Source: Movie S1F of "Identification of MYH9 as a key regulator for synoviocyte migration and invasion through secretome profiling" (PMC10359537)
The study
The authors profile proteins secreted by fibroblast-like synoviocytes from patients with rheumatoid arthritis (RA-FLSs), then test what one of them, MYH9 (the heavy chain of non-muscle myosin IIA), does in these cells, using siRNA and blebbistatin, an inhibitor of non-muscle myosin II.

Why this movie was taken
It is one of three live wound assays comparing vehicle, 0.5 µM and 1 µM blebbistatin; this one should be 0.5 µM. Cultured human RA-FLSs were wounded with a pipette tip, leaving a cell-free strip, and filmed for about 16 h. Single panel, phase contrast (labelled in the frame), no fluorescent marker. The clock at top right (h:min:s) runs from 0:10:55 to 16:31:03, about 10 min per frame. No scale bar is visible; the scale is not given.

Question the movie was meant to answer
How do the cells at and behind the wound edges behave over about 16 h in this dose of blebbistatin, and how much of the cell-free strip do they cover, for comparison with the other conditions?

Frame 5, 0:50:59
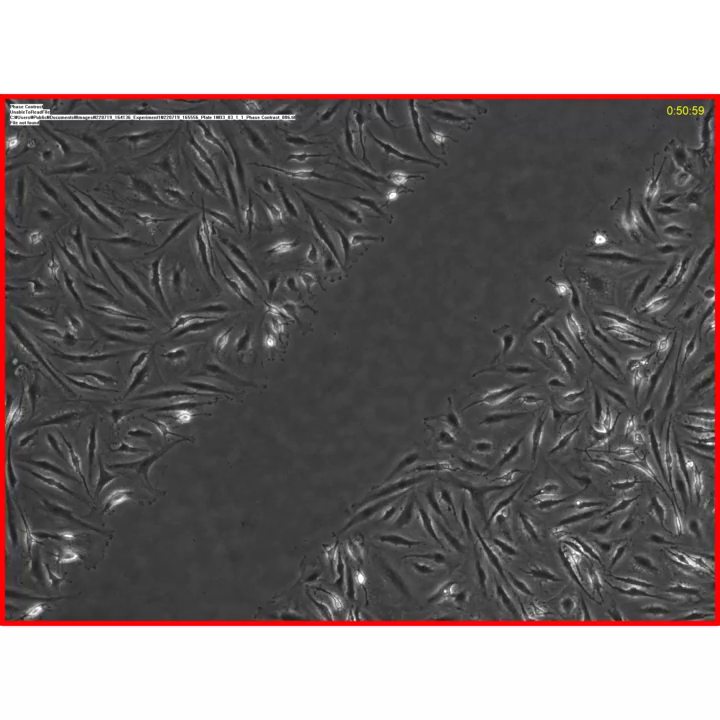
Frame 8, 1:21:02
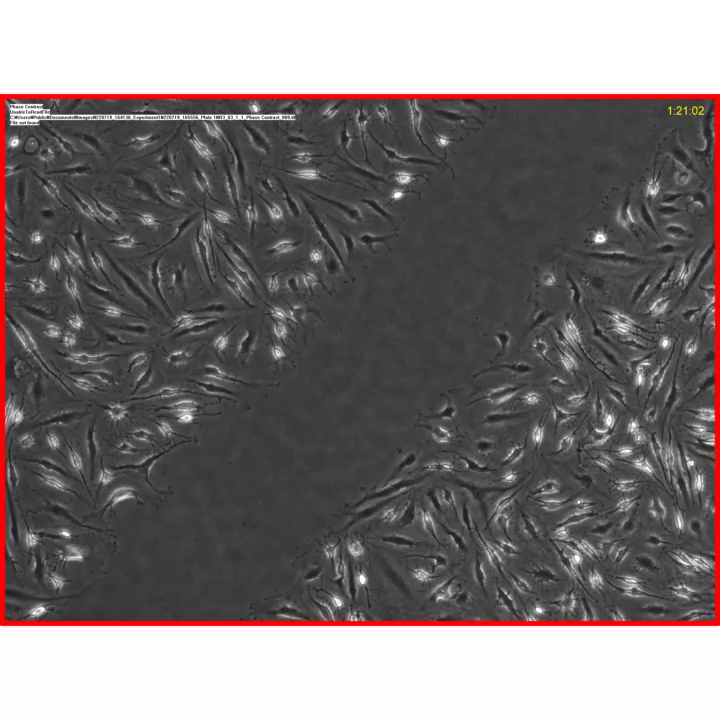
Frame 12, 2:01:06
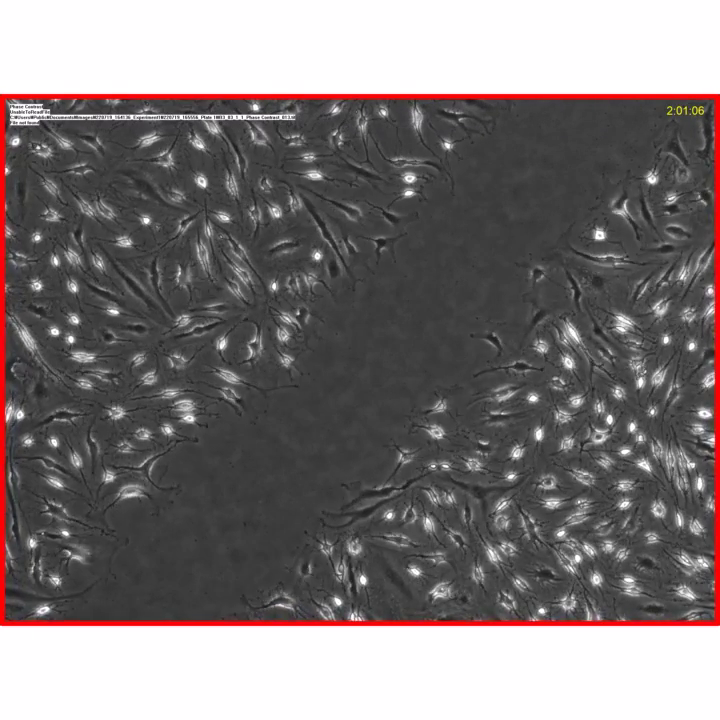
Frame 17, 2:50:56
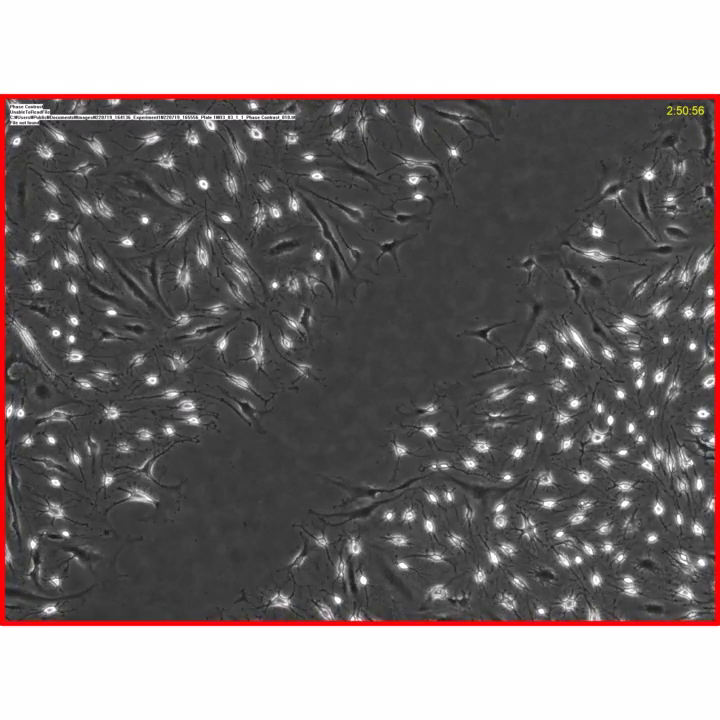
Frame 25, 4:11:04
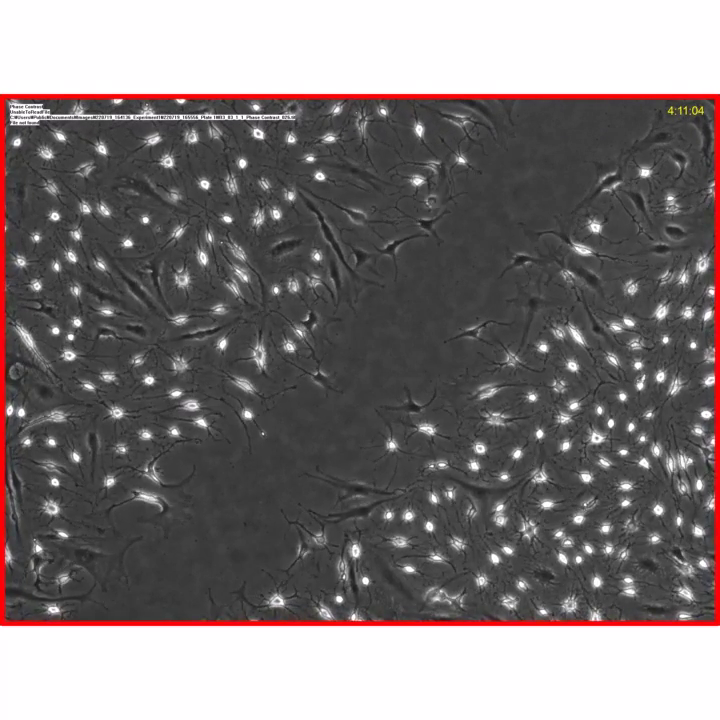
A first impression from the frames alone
Near-synchronous, reversible switch of a whole synoviocyte layer from spindles to compact bodies with anchored branched arms. The frames show most deep fibroblasts drawing in their bodies from about 0:50. They are phase-bright stars by about 3:20, and many re-flatten from about 5:20 without detaching or fragmenting. The background does not predict this. The notes report the same timing in the vehicle and 1 µM movies, so low-dose blebbistatin is probably not the cause. Fibroblasts and other cells are known to take on a star shape when Rho-driven tension falls or cAMP rises, and stress-driven contraction can also shorten bodies. Which direction tension moves here is unknown. A stimulus shared by the wells (medium, temperature, pH, vehicle or wound-released factors) is a guess. If this is a general response of RA synoviocytes, it would confound early readings of any scratch assay.

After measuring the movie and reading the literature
Joint-lining cells briefly ball up, then flatten
In three wells of one plate, one without the drug and two with it, many scratched human joint-lining cells drew into bright bodies on thin branches within about two hours and mostly flattened again over the following hours; the drug is not needed, and the cause was not tested.

What could not be tested comes first. No movie has an unwounded, medium-only or environment-logged well, and none reports adhesion, height or tension. The cause is therefore inference.

The shape change is there. In the main movie, spindle-shaped synoviocytes become compact bright bodies on thin branched arms, and many flatten again in place. Bright bodies rise from 40 to 207 between frames 1 and 20 and fall to 76 by the end. Among 146 sites bright at frame 20, median onset is frame 6 and median loss of brightness frame 49, with 12% still bright at the end. Entry is near-synchronous; recovery is spread over hours. The strip's brightness is steady and flat cells stay sharp beside bright ones, which argues against a focus or display artefact.

Parts of the first description are not secured. I did not count all cells, so 'whole layer' is a visual impression. The deep-layer bias holds on one side of the main movie but not the other. The smooth, cell-free area behind the wound did not increase. Halos and arms weaken that measure, but loss of adhered footprint is not shown. Some later bright spots are dividing cells.

Blebbistatin is not required: 3 of 3 wells, including vehicle, change with half-rise at frames 7, 8 and 9. They are wells A1, B3 and A3 of one plate and run, so this is one event in three wells. None of three siRNA scratch movies shows the wave, although exposure shifts make the count insensitive in two of them. Those assays also differ in serum, cytokine, transfection and run. A general scratch response is unlikely, but the trigger stays open between fresh 5% serum/DMSO medium, a temperature or CO2/pH excursion, and other shared factors.

The paper does not discuss the event in the passages read. Figure S4B shows bright bodies at 9 h without comment, and Figure 7D plots only closure. Figures 6C and S5B were not opened.

The nearest paper opened shows trabecular cells rounding under ROCK inhibitors and recovering after washout; LPA contracts fibroblasts. Rounding and recovery are thus ordinary, and phase contrast cannot tell whether tension rose or fell. What remains is a caution: in this plate, the first hours of migration were filmed during a disturbance present in every arm. If the plotted replicates behaved alike, the 3 h and 6 h closure values include it; that was not tested and does not overturn the drug comparison.

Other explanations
Blebbistatin as cause: about 2%; the vehicle well does it. A modifying effect on timing is not excluded.
Within the shared trigger (85%): DMSO alone, serum contraction, pH, temperature, light and wound factors all remain. Serum: for, 5% v 1% FBS between assays and LPA contracts fibroblasts; against, slow 1-2 h onset, and rounding is also produced by ROCK inhibition, the opposite tension change. Wound factor: against, no outward wave.
General response of these cells to any scratch: about 4%; 0 of 3 siRNA scratch movies show it.
Toxicity: about 4%; most sites recover (88% lose brightness by the end) and cells migrate and divide.
Focus, optics or thickness change without footprint loss: about 3% for a pure focus artefact, since flat cells stay sharp and arms appear. Thickening with kept adhesions is not excluded, because the smooth-area measure did not rise.
Mitosis: about 2% for the first wave; explains some later doublets.

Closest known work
PMC4725980 (opened), nearest: ROCK inhibitors make monkey trabecular meshwork cells retract and round by 60 min, recovering 2 h after washout. Same: adherent cells round and recover. Differs: known inhibitor, other cell type, washout needed.
PMC8191289 (opened): LPA or S1P contracts cultured fibroblasts, measured as covered area. Differs: added agonist; not RA synoviocytes.
PMC4203966, PMC5702485, PMC1174939 (openings only): RA synoviocytes respond to LPA and thrombin/Rho; shape wave not seen in the openings.
From memory, unverified: stellate synovial cells after prostaglandin/cAMP; searches 30 and 37 did not retrieve them.
Left as new: only the description of a 1-8 h self-recovering episode in one plate of RA synoviocytes, cause unknown.

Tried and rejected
Focus, drift, illumination and repeated frames; outward wave from the wound; onset gradient across the field (weak, |rho| up to 0.27, inconsistent between wells); dose order in peak size; mitosis as the first wave. A check stopped with an error after its main numbers printed; artefact checks were redone in a check. Whole-field drift estimates against frame 1 (up to 16.6 px in main at frame 12) are unreliable because the cells change; steps between frames were used. In supp008, overlay text inflates the left-deep value (8.1% at start) and a fibre crosses the field, so its zone values are indicative only. Six literature searches (30, 31, 32, 34, 37, 39) gave no direct match for an RA-synoviocyte shape wave.

